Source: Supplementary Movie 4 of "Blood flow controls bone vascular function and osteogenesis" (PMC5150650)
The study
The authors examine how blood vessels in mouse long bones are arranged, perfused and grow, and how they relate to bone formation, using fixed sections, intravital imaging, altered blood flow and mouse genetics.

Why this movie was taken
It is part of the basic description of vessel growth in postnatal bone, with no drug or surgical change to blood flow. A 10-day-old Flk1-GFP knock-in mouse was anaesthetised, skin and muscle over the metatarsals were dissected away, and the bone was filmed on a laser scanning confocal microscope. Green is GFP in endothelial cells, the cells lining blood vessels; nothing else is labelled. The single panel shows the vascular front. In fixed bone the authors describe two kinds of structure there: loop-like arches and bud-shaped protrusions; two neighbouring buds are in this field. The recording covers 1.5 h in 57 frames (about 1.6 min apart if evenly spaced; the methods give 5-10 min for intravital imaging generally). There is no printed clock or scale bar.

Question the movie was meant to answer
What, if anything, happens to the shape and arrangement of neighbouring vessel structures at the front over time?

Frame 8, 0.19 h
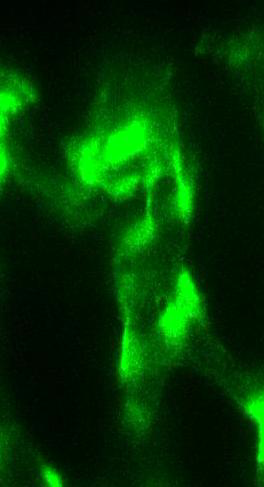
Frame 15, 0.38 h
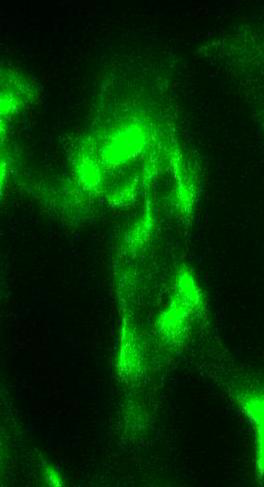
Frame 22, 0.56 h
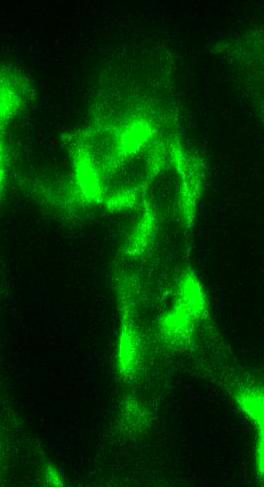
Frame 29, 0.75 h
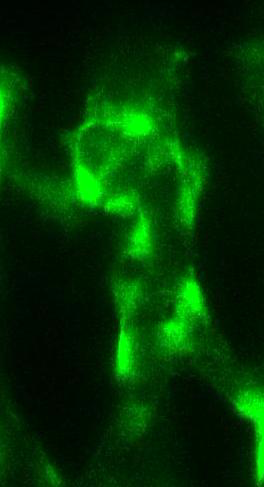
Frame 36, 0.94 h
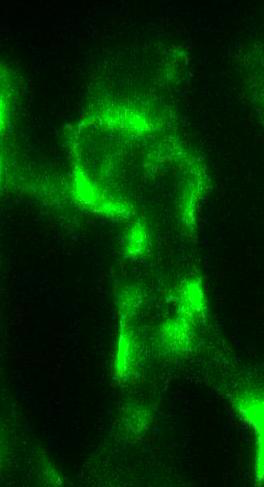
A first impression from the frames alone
A closed chamber opens inside the compact bud before the bud joins its neighbour. Seen: at 0.38 h the flank and largest cells are close together with only a narrow gap. A roofed dark space is clear by 0.54-0.59 h and is a rounded chamber with a thin smooth outer wall by 0.75 h. This precedes loss of the partition to the neighbouring space (0.67-0.75 h), and the chamber shows no opening to that space or to the column in this plane. Inference: the bud may make its own lumen pocket by cells parting at their contacts, and only later connect it, instead of receiving lumen by extension from the column. The background describes buds and arches but not how a bud hollows. The alternative is that the plane slid into a cavity already connected above or below.

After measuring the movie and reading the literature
A hollow appears in a bone vessel bud
In one growing bone vessel bud, seen in a single optical slice, a dark space ringed by lining cells opens before the bud joins its neighbour, but the slice cannot show whether that space is new or was already open above or below.

Whether this chamber is a closed, self-made lumen cannot be tested: the movie is one plane with one label, without tracer. What follows concerns one opening in one bud.

The event is in the pixels. At the start, two bright cells of the bud meet with only a valley between them. A dark basin with its own minimum is near noise at frames 14-17, clear from frame 18 (0.46 h), and about 1,050 pixels at frame 29. A thin roof brightens by frames 23-25. Grey level falls from 232 to 95 by frame 31, while avascular tissue stays near 11. The partition between the neighbouring slit and the right-hand space is gone later, at frame 33 (0.86 h). The reported order holds in this plane.

Several measurements go against the reader's inference. A dark slit already lies under the large cell in the first frames, so the bud was not solid. Before frame 14 the site has no inner minimum and may be a groove open to the bud's edge. The septum between chamber and slit weakens yet remains traceable at the end, so connection of the chamber is never seen. The floor stays about five times brighter than outside tissue, and the chamber shrinks to 539 pixels by the end.

I favour an existing lumen, connected out of plane, coming into section. Distant structures brighten or fade in opposite directions and other dark spaces deepen. Lateral drift is below one pixel. But some results go against a mere focus shift: distant structures do not track the chamber step by step, change is stronger in the bud (35% against 26%), and its corner moves outwards about 14 pixels. Real spreading of cells is therefore likely in part. The plane shift is inferred.

In the one other usable movie, a dark oval opens in a bud tip, with local change three times that of the remote field (0.257 against 0.082). That supports real local movement, but its basin fluctuates and no joining follows. The dextran movies are too short.

The source prints this sequence in Fig. 3i and marks only the vanishing junction between buds. It describes buds as lumenised and shows red cells in buds before fusion. Pocket-then-connect lumens are established in zebrafish, the nearest paper opened being PMC8380458. Left as new is one unremarked in-plane sequence in a mouse bone bud; my search was limited.

Verdict: the opening and its in-plane order are seen; cause, closure and lumen identity are untested. Z-stacks with circulating dextran would decide.

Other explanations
A. Real widening in plane of a lumen already continuous with the column out of plane, as cells spread and flatten (about 34%). For: edge bulges, block-shaped cell becomes a thin roof, bud-biased change; local opening in Movie 3. Against: remote changes occur too; no depth data.
B. De novo pocket by cells parting at a contact and connecting later, the reader's reading (about 14%). For: enclosed in plane before the other partition is lost; cell parting looks real; mechanism known in zebrafish. Against: slit already present at f1; pocket lies between two cells of one bud rather than at the contact between buds; possible groove at the start; raised floor; chamber septum never clears. Untested: tracer, apical and junction labels, z-stack.
C. Surface groove roofed by a lamella, enclosing matrix or an unlabelled cell (about 6%). For: no inner minimum before f14 and a late roof. Against: interior far brighter than outside tissue, thin septum shared with a lumen-like slit.
D. Display, bleaching or splice artefact (about 1%). Flat background, smooth frame differences.

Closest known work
Nearest on mechanism: PMC8380458 (opened): zebrafish anastomosis forms a junction-ringed luminal pocket between two tip cells, later connected to the vessel lumen; isolated pockets in rasip1 mutants may be collapse, local cord hollowing or vacuoles. Same: pocket before continuity. Differs: fish, labelled junctions and microangiography, pocket at the contact between sprouts. Nearest on material: PMC5150650 (opened, source): same event printed in Fig. 3i, buds already lumenised, chamber unremarked. PMC11550478 (opened): same zebrafish vessel, junction patch opens to a ring with apical membrane. PMC6045577 (opened): live mouse cornea sprouting, lumenisation and fusion; passages read do not describe isolated pockets. PMC13624360 (opened): review of the cartilage-bone front; passages read do not treat bud lumen origin. PMC9346000 (opened): neonatal long-bone imaging, no match for the terms. PMC4338030 (not opened, abstract only): Xenopus lumen formation. LEFT AS NEW: only the unremarked in-plane sequence in one mouse bone bud; no new mechanism is shown.

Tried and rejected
Bleaching (mixed-direction changes, flat background); lateral drift (under 1 px to f47); splice or repeated frames (smooth differences); discrete focus jump at f22 (0.7 px whole-frame, but only 0.1-0.25 px on half-frames); stepwise remote-chamber correlation as a drift test (r -0.21 to 0.29, does not support drift and cannot exclude it); dextran movies as a fill test (too short, different field); my earlier statement that the Movie 3 oval opens during field-wide dimming, withdrawn after a check.

